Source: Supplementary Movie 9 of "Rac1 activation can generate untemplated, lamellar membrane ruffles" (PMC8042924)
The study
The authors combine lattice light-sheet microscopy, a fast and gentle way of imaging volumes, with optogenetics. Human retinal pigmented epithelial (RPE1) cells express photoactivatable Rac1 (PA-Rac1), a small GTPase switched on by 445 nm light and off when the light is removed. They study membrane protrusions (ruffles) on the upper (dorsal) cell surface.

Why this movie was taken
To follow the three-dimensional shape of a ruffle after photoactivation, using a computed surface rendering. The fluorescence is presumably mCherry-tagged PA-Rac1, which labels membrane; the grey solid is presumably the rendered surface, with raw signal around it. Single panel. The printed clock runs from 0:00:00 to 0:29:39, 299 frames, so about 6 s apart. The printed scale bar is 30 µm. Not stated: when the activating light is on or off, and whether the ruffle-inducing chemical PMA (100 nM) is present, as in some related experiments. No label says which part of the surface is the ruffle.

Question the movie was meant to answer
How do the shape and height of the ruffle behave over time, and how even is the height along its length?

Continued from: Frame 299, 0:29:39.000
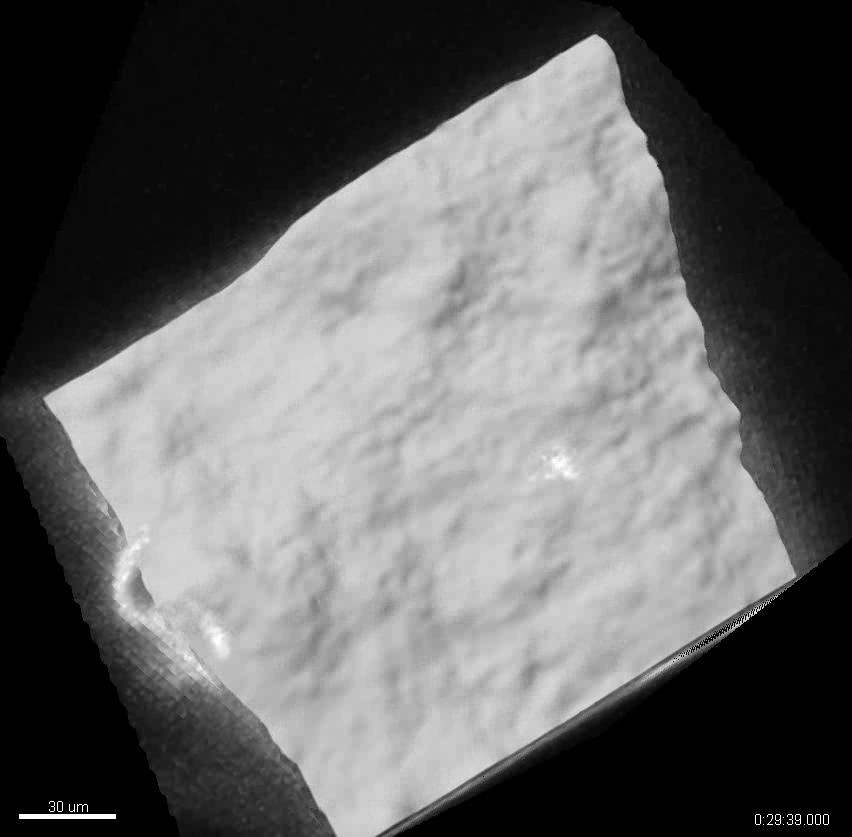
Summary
In PA-Rac1 cells, light exposes Rac1's effector face. From other work, Rac1 then acts through WAVE and Arp2/3 to build branched actin that lifts the dorsal membrane into ruffles, while actin disassembly, tension and contraction lower them. Here the surface raises narrow walls from about 0:49, dips to low relief near 4:48, then joins several walls into one spanning nearly the whole sheet by 8:33. From 10:21 that wall buckles, hooks and straightens repeatedly, probably because its free edge outgrows its base. Neighbouring ruffles rise, merge and fall on their own schedules: the central one is gone by 12:37 while the lower-left one lengthens. Ruffles also curl into cups; a large pouch nearly closes at 16:42, then reopens from 17:17. Steep relief stays high until about 17:00. It drops sharply by 18:05 as the pouch and long wall collapse together, and declines further, although the lower-left ruffle stays prominent until about 20:55. Small ruffles restart until about 28:43, and none stands at 29:39; the fine grain left is mostly noise in the fit. This decline fits waning Rac1 drive, but without the light timing, cause and onset remain inferred. In another movie of this study with labelled light periods, a long ruffle was still present about three minutes after the light went off and small ones lasted longer, so relief need not follow the light closely.

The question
The movie answers this partly. Shape is shown clearly: ruffles begin as short crests, join into long walls, wind into S-shapes and hooks, fold into cups, and flatten (8:33, 13:14, 17:41, 29:39). Relief rises, fluctuates within a minute or less, and eventually falls, but the tilted view gives no height scale, so neither peak height nor rates can be read. Relief appears uneven along the length: at 8:33 the long wall's middle has a broad face beside a narrow, kinked stretch. The middle becomes more even by 13:58, then loses that evenness from 14:24. Folding, overhangs and fitting errors, especially in the first minute, could mimic height changes. Lengths are also uncertain: the printed bar makes the sheet 160-200 µm on a side, whereas another movie of this study frames a whole cell about 50 µm across.

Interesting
Ruffle edges can swing right over between nearly fixed ends: the lower-left edge moves about 50 µm by the printed bar in under a minute to 17:41, while its ends move about 10 µm. At 1 µm/s it would outpace the 0.18 µm/s of circular dorsal ruffle fronts (PMC5481797), and a tall, flexible sheet may flop over. I am sure of the reversal but unsure of the mechanism, because a bar that is several-fold too generous would bring the speed close to actin's range. Checking the voxel size and imaging an F-actin marker would test it.

Cup-like folds narrow or close without showing a vesicle, and one reopens (16:42 to 17:41). In macrophages, ruffles that close without PI3-kinase activity collapse back unsealed (PMC8355319), and cups driven by continuously lit PA-Rac1 stall until the light is removed (PMC8203412). These may be such abortive cups or merely touching folds. I am fairly sure that one reopened, but unsure what it was. Fluid-phase dextran and a PIP3 reporter, with known light timing, could separate these possibilities.

Dense membrane patches show through the surface for roughly the first ten minutes, are hidden while the tall walls stand, and reappear from about 21:53 as ruffles sink, one brightening where the lower-left ruffle is lost (28:43). Ruffles also regrow where they had faded (central site, 5:12; lower-left step, 24:42). Ruffles may collapse into folded stores that are later redeployed. My confidence is low, since the fit can cover or uncover signal. Raw volumes imaged through repeated light pulses would show whether membrane leaves and re-enters the same patches.

